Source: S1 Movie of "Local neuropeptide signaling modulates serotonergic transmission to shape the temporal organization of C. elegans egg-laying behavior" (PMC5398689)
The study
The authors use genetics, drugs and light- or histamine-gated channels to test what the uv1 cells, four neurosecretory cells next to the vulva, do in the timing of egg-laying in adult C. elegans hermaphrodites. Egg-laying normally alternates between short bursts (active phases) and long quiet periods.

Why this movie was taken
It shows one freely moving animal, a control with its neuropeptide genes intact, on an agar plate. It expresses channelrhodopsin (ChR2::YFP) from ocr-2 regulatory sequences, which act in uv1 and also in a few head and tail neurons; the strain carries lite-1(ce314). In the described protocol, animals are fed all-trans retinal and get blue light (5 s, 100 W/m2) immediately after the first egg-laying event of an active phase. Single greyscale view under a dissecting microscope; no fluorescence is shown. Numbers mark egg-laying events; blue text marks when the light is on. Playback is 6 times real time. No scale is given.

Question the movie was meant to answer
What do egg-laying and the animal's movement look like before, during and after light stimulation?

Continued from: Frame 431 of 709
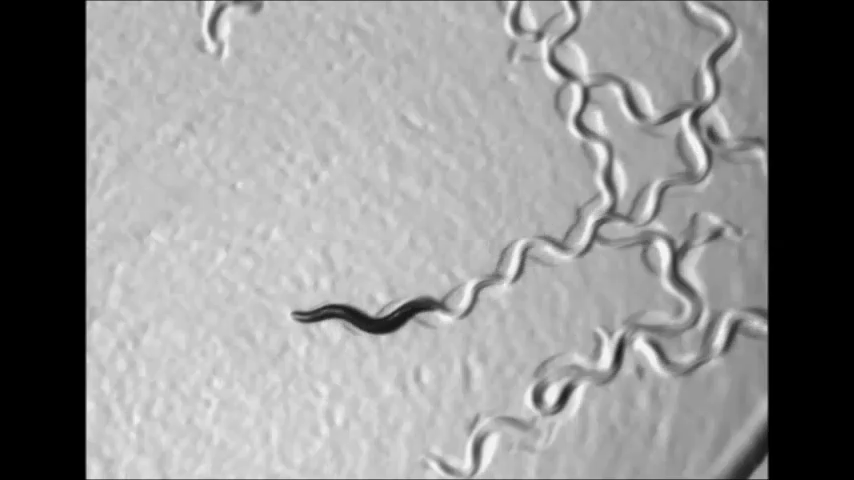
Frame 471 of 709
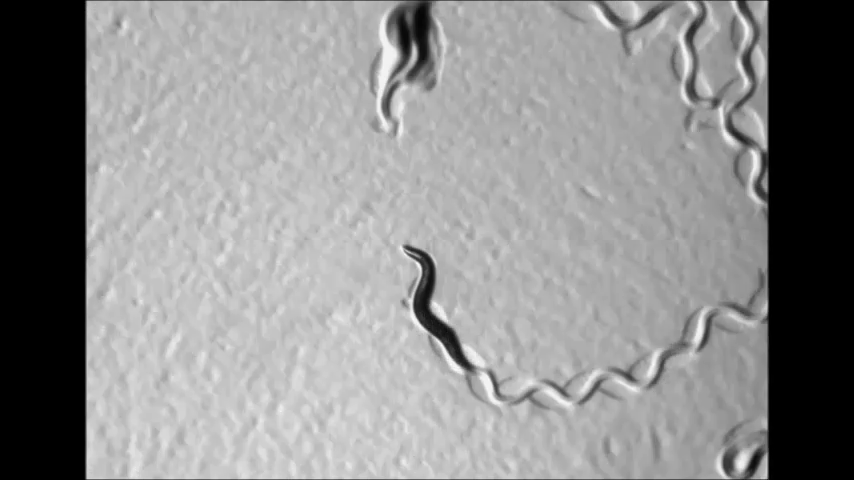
The animal strengthens the slight steering bias of the previous stretch into a broad turn, swinging through most of a right angle over a little more than one body length. No single sharp hook sets this one: successive bends on the inner side are favoured, and the body follows each in turn. Other studies describe such gradual curving as a steering mode distinct from abrupt reorientation (PMC4653917), probably produced by head and neck motor neurons weighting one side of each swing.

Progress is uneven. Past midway, the animal slows to about half its pace while its head swings to the opposite side, then it advances again without an evident reversal. The small mark now beside the anterior body lies where the head tip had been before that swing, so it is a head imprint and not an egg.

The fresh groove shows no egg, and no count or light label appears. Laying therefore stays silent through this slowing, as expected from either lasting uv1 inhibition or a burst that ended by itself.

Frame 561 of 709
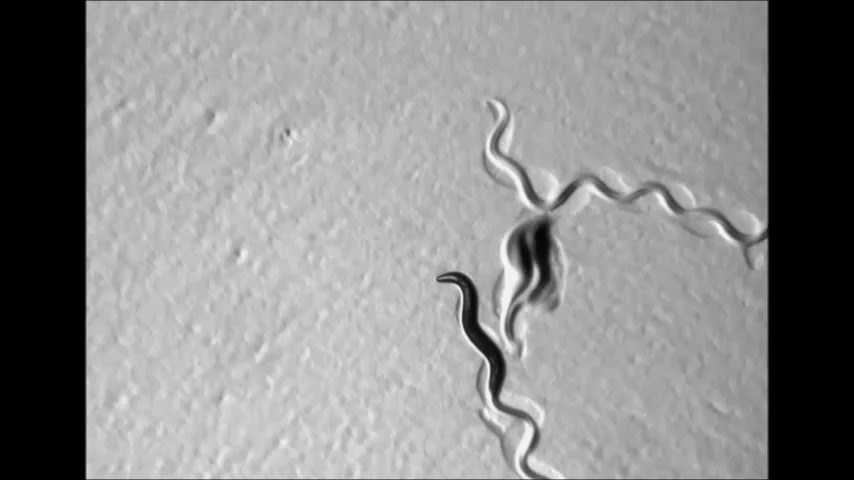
The animal breaks its broad turn with a head probe and a short reversal, then runs forward past a deeply disturbed patch of lawn, still without visible laying. After a short advance, the head pushes ahead and the whole body backs by about a sixth of its length, leaving a rough imprint beyond the head. The head then swings to the opposite side and back, and the body passes alongside the imprint, leaving it as an unused side branch. The probing resembles that seen before the light. The reversal is brief, comes long after light-off and involves no lawn edge, so a spontaneous change of direction explains it without channelrhodopsin aftereffects.

Progress stays slow until the head nears the patch, then about half of the one-and-a-half body-length advance follows quickly. The body passes just outside the patch as the head hooks away. Touch or altered bacterial cover may have biased head steering, but an ordinary swing would look similar.

No egg is evident in the fresh groove and no new count appears, so the silence outlasts another change of direction and run. That extends the quiet period, but does not show whether uv1 ended the burst.

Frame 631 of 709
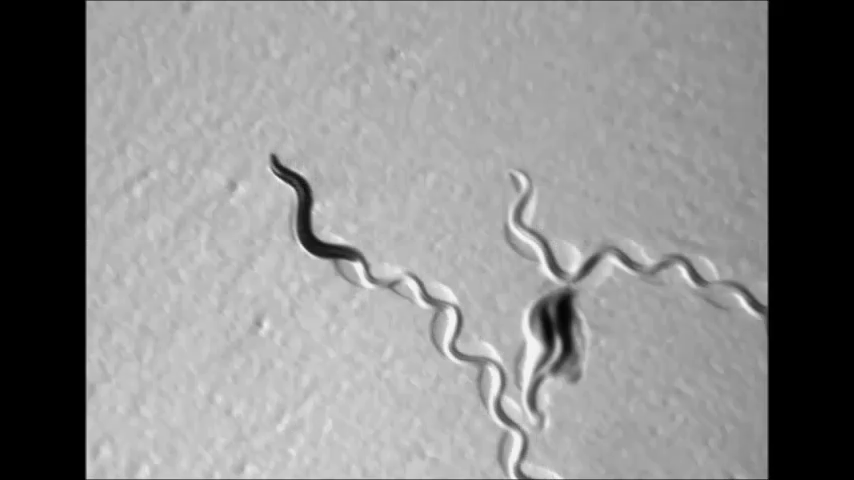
The animal sustains its forward run beyond the disturbed patch for slightly more than two body lengths, while egg-laying stays silent. The hooked head did not commit it to a sharp turn: the next swing went to the opposite side, so the hook was an ordinary half-wave. This weakens the idea that contact with the patch steered it away. The bends then become shallower and the body straightens, so the swing amplitude set by head and body-wall muscles can fall without forward progress stopping.

Progress later slows to about half as the head reaches a small mark on the lawn. The head swings toward it, and the animal partly regains its pace as its body passes over that spot on a heading turned toward that side. Head touch or chemical cues could have prompted this, but a spontaneous slowing is equally plausible. The mark was there before the animal arrived, so it is not a newly laid egg.

No egg is evident in the fresh groove and no new count appears. The silence now outlasts several speed changes, still without identifying uv1 as its cause.

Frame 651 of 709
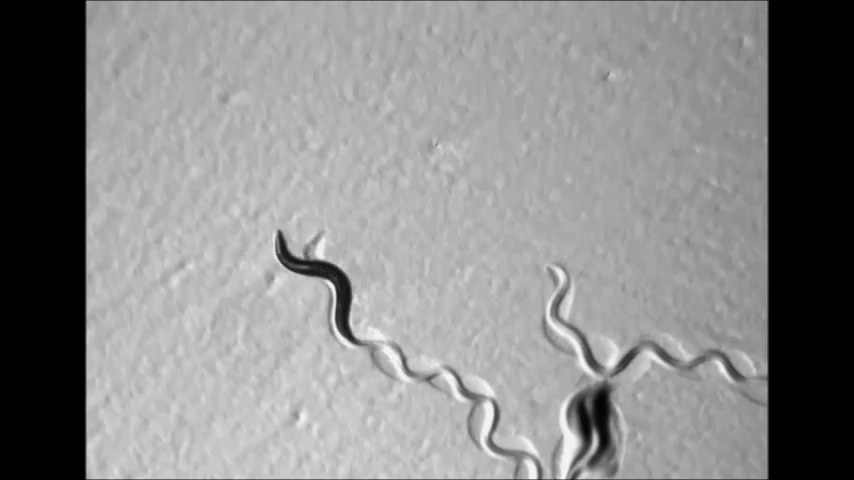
The animal interrupts its forward run with another head probe, then steers to the opposite side and resumes crawling, while egg-laying stays silent. In the first half of the interval its tail and mid-body end almost where they began. A fresh imprint beyond the head tip shows that the head pushed forward and drew back, perhaps with a very small whole-body reversal. The head then swings the other way, and the body advances about a third of its length through that new bend, leaving the imprint as an unused side branch.

Head and neck muscles probably sampled one direction before the travelling body wave committed to another. The same sequence occurred before the light, so no lingering channelrhodopsin effect is needed to explain it.

The imprint formed at the head, not the vulva, so it is not an egg. With no egg evident in the fresh groove and no new count, the quiet period continues; uv1 inhibition and a naturally ended burst still both fit.

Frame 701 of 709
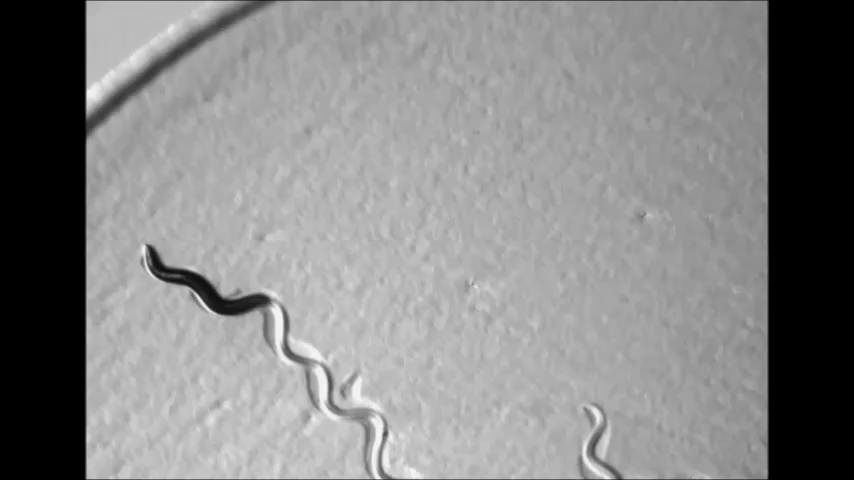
The animal follows its new head bend into steady forward crawling, advancing more than one and a half body lengths while the count stays silent. It keeps a fairly even pace without reversing, and its tail passes well beyond the place where its head had been. The last probe remains an unused side branch. A wider head swing leaves a small scuff beside the groove and shifts the path briefly sideways, but alternating waves continue. The lawn border reappears ahead, still well away from the head, so it has not visibly altered this run.

A tiny dark speck is uncovered beside the groove soon after the tail leaves it. It lies exactly where the lawn already carried the small mark that the animal crossed earlier, so it is that mark and not a new egg. With the recording almost over, one egg is counted before the light and none after. That fits uv1 inhibition, but this animal alone cannot exclude a burst that ended by itself.

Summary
In *C. elegans*, HSN and VC neurons drive the vulval muscles to expel eggs in bursts; uv1 cells beside the vulva may restrain them. Uv1 activity is inferred here, never seen. No frame rate is given, so times are frame numbers; the picture renews every ten frames.

From frames 1 to 161 the animal crawls forward over the bacterial lawn, slows, probes with its head and turns, with no visible laying. It stalls at the lawn edge (141–161) and withdraws its head by 171. By 181 it has expelled one counted egg from the outer side of a sharp body bend. Its head is beyond the border when blue light comes on (about 197–233). It reverses roughly two-thirds of a body length, then turns inward and crawls forward (241–261).

From 261 to about 350 it runs about one and a half times as fast as before it reached the rim. Afterwards it alternates runs, slowing, turns and a brief reversal (501). No second egg is counted. The dark speck uncovered late in the movie is a mark already on the lawn, not an egg.

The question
The movie answers this clearly as description, but only partly as a test of uv1. Before light, the animal crawls, slows and steers, then lays one egg (181). During light, it reverses from the lawn edge. Afterward it crawls vigorously and lays no counted egg. That silence lasts about thirteen light-pulse lengths, or roughly a minute if the pulse lasted the stated 5 s. Elsewhere, eggs within a burst follow with a time constant of about 20 s (PMC2887794), so an ordinary gap is unlikely but possible.

This fits channelrhodopsin-driven uv1 output ending the active phase. In the companion movie, an *nlp-7 flp-11* double mutant given the same stimulus also backs and turns, yet lays three more counted eggs. Avoidance therefore need not stop laying, and those peptides are implicated. Still, each movie shows one animal, and without an unstimulated comparison a naturally short burst remains possible. The mutant's response away from the rim makes the edge alone an unlikely cause of the reversal; head sensory neurons are likelier, though residual light sensing is not excluded.

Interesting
1. The animal ran faster after the light (261–350), and in both movies it turned away from the side where the egg emerged. This may be an escape response from head neurons, perhaps with release from slowing by VC neurons. The speed change is measured; its cause is a guess, and two turns may be coincidence. Test with channelrhodopsin restricted to uv1 or ASH.

2. The egg emerged while the vulva lay on the stretched side of a deep bend (181). In other recordings HSN peaks at this relaxed phase before egg release (PMC5142809). The bend may have helped trigger expulsion, but one egg may be coincidence. Test by aligning many first eggs to posture, with vulval-muscle calcium imaging.

3. The head often pushes forward, withdraws and leaves an unused side branch (61, 501, 641), sometimes with a small whole-body reversal. Probing may sample directions before the body commits. The imprints are clear; their function is a guess. Test by tracking head angle against later heading, with head motor neurons silenced.

